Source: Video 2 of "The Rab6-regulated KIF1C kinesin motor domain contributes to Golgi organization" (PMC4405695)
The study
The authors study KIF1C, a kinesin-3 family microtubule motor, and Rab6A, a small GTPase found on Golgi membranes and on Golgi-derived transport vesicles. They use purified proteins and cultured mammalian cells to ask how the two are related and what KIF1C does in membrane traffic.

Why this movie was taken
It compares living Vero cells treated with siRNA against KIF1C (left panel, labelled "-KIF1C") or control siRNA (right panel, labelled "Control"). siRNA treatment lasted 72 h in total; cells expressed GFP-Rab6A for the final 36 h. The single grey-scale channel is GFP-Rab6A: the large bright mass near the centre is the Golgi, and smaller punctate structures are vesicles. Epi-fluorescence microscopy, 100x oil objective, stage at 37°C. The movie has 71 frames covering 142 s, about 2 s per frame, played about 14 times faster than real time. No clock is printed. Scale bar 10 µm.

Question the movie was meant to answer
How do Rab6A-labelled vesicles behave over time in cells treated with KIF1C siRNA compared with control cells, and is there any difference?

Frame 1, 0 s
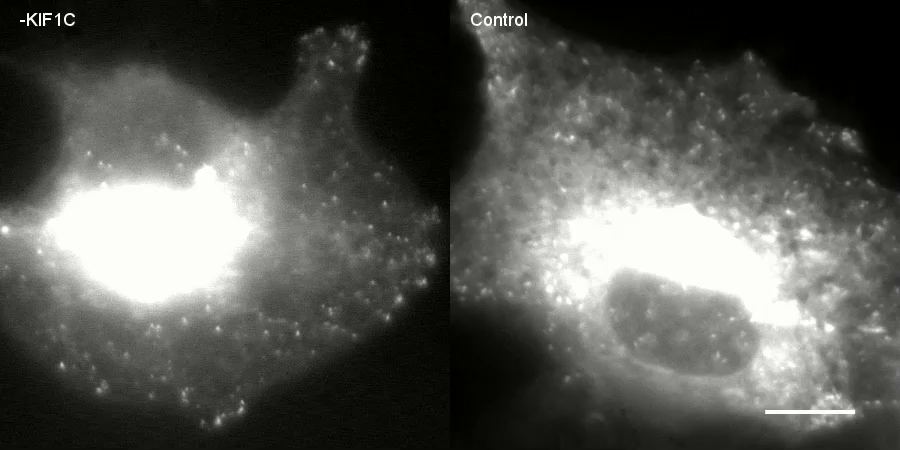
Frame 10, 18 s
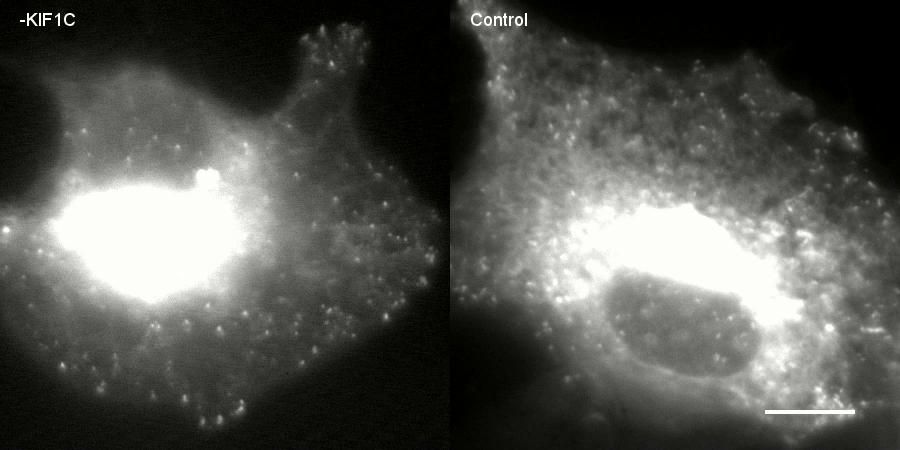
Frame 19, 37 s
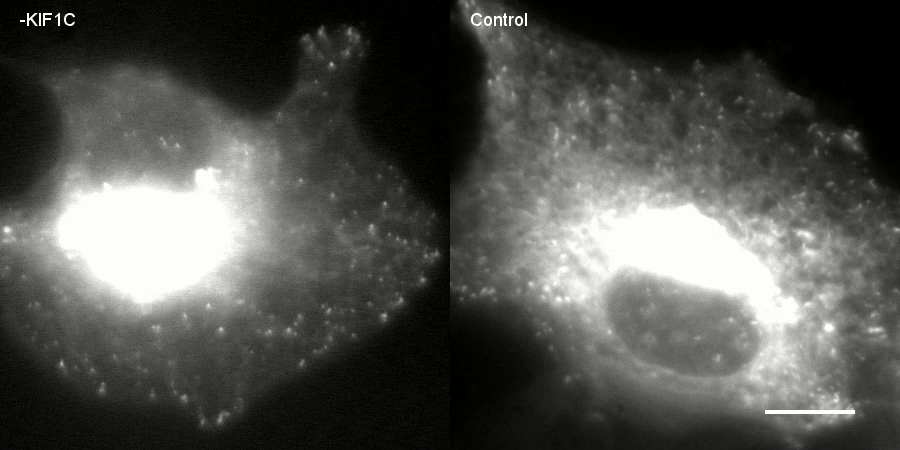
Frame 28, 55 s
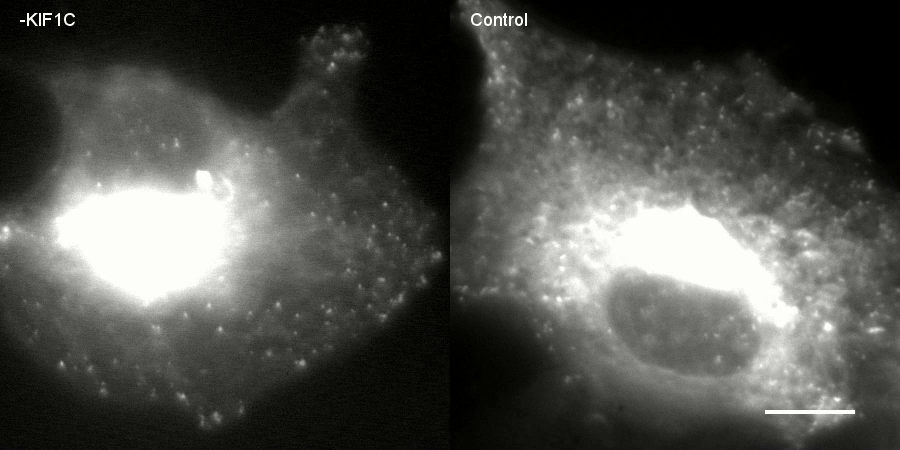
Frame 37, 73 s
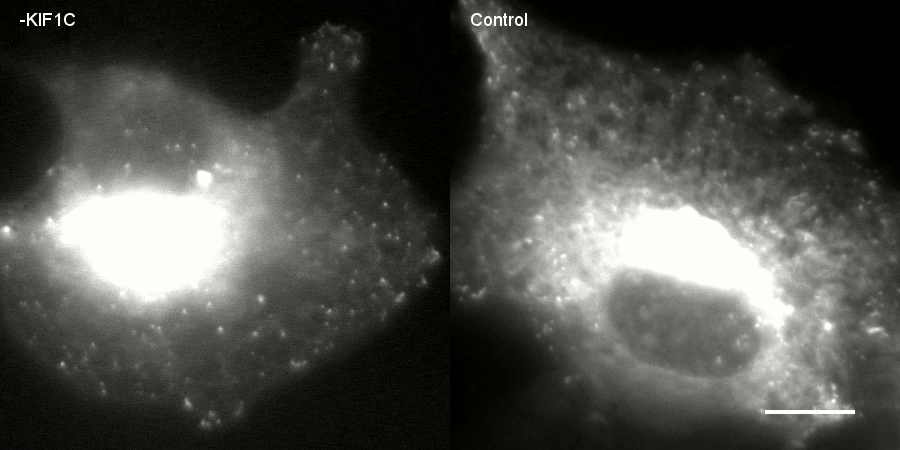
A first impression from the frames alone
A two-lobed Golgi satellite loses one lobe, which changes from branch to ball to arc and is gone within about 12 s. Seen: at about 4-32 s the body has two blunt lobes. At 37-41 s the lobe facing away from the Golgi centre spreads sideways. By 45 s it is a branched piece, by 49 s a hook, by 53 s a round spot and by 55 s an arc about 3 µm across. By 57 s only a faint patch remains. The parent is then a single round body that persists to 142 s. The notes treat the tubule and the body as neighbours; the sequence suggests the tubule is the body's own lost lobe. Inference: several motors pulling in different directions, followed by collapse and renewed stretching, could give the branch-ball-arc sequence, and the loss could be vesiculation, return to the Golgi or a move out of focus. It happens despite KIF1C siRNA.

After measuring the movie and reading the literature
Golgi-side blob sheds a branching, shape-changing membrane piece
Once, in the single KIF1C-depleted cell filmed, a bright Rab6A body beside the Golgi lost about half of its outer side as a branched piece pulled away; the piece folded, balled up and stretched again, then faded to a dim patch, and a dimmer Rab6A structure was seen beside the body for about another minute.

This is one event on one body in one KIF1C-siRNA cell. Two limits come first. Body and Golgi are saturated, so no mass balance can be made. And when I measured the outline of other saturated areas, drops as large as this body's occurred in 5 of 23 windows of the same cell and 17 of 39 of the control. The size of the drop is therefore not evidence by itself.

What is seen still supports most of the first reader's account. From frame 3 the body has a changing shoulder on its outer side. It grows a finger at frames 19-20, a blunt arm at 21 and two thin arms at 22; by frame 24, about 47 s, a Y-shaped piece is free. The outline falls 35% between frames 14-20 and 24-30, and the loss is where the piece left: 53% on the outer side, 12% on the inner side, with similar values at three thresholds. Even shrinkage by bleaching would not be one-sided. The free piece keeps its signal within 10% over frames 23-26 while changing from Y to hook, balls up at 27 and is a 2.9 µm arc at 28. One object changing shape is the simplest reading. A carrier docked on the body from before the movie would look the same and stays possible.

The ending differs from the report. Signal falls to a blurred patch at frame 29, inside the range of reference frames. The region beside the body is empty at frames 28-29, then holds a spot or short rod from 30 to about 59, reaching 61% of the piece's peak signal at frame 42. It may be the same carrier or another; a jump of about 2 µm in one frame leaves identity open. The body does not regrow, which is against full return. The arc may partly be motion blur.

The likely biology is release of a tubular carrier from a Golgi-edge element. Motors pulling in different directions are untested: no motor or microtubule is labelled. KIF1C siRNA gives over 90% depletion by blot, but this cell was not assayed and there is no control event, so nothing follows about KIF1C.

The paper tracks puncta from this movie and does not describe the event in the text or figures I opened. Rab6 tubules released from the TGN, fission at Golgi extremities and short, motile, occasionally branched carriers are published. What is left is a vivid single shape sequence of a known kind.

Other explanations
(a) A neighbouring carrier, docked on or passing the body, left, with nothing lost by the body: about 15%. For: saturation could hide a docked carrier, it would give the same one-sided loss, and small dim spots moved nearby at f3-f9. Against: the shoulder belongs to the outline from f3 and arms emerge from it. Docking since before f3 cannot be excluded.
(b) Bleaching under a saturated display makes the lobe vanish: about 3%. For: saturated area above grey 200 falls 42% over the movie, similar outline drops occur elsewhere, and bleaching explains the body's apparent separation from the main Golgi near f36. Against: loss is one-sided and a moving piece is seen.
(c) Rotation or refocusing of one rigid body: about 4%. Against: dark gap at f24-28, no sharpness jump.
(d) Donor is a swollen endosome or recycling compartment, not Golgi: cannot be excluded, no marker; changes the donor's name and not the event.
(e) The f28 arc is motion blur of the ball: about 25% for that frame; exposure not given. For: similar signal in ball and arc (2653, 2514), peak 43 to 32. A stretched tubule gives the same.
(f) Return to the body: the outer side does not regrow after f29, which is against full return; fusion with the main Golgi is untestable.

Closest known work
Nearest: PMC3578815 (opened): live Rab6-GFP on dynamic tubules protruding from the TGN and released. Same: Rab6 tubular carriers leaving Golgi membranes. Differs: macrophages; in the parts read, no branch-hook-ball-arc sequence and no compact donor losing one side. LEFT AS NEW: only this shape sequence in one event; no new mechanism.
PMC5665954 (opened): GFP-RAB6 carriers leave at fission hotspots at Golgi extremities, about 1 s each; blocking KIF20A or myosin II gives long connected tubules. Differs: small vesicles, HeLa.
PMC4021352 (opened): ER-to-Golgi carriers form short (<5 µm), highly motile, occasionally branched tubules, 1-2 per control cell per 50 s, more after dynein depletion. Differs: cargo and direction.
PMC4530959 (opened): Golgi tubules branch, retract, swell, and collapse after fission. Differs: brefeldin A and PKA inhibitors, minutes.
PMC9745180 (opened): calls Rab6 carriers highly pleiomorphic and dynamic.
White 1999 and Girod 1999, cited there, were searched for but not found or read.

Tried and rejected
Outline drop as stand-alone evidence: REJECTED, equal or larger drops in 5 of 23 and 17 of 39 other windows; the one-sided test was added after this. Integrated body signal: saturated. Fixed-background subtraction merged everything; local median used. Large-aperture excess to separate defocus from loss: noisy (about 11400 at f28, 6300 at f29, 4900 at f30; pre-event -1300 to 5500), inconclusive. Search for other elongated structures: 301 and 1208 hits, mostly merged puncta; no control rate. Phase-correlation drift: all zeros, not trusted. Video 1: no cells. Two scripts failed; one stopped after the threshold table.

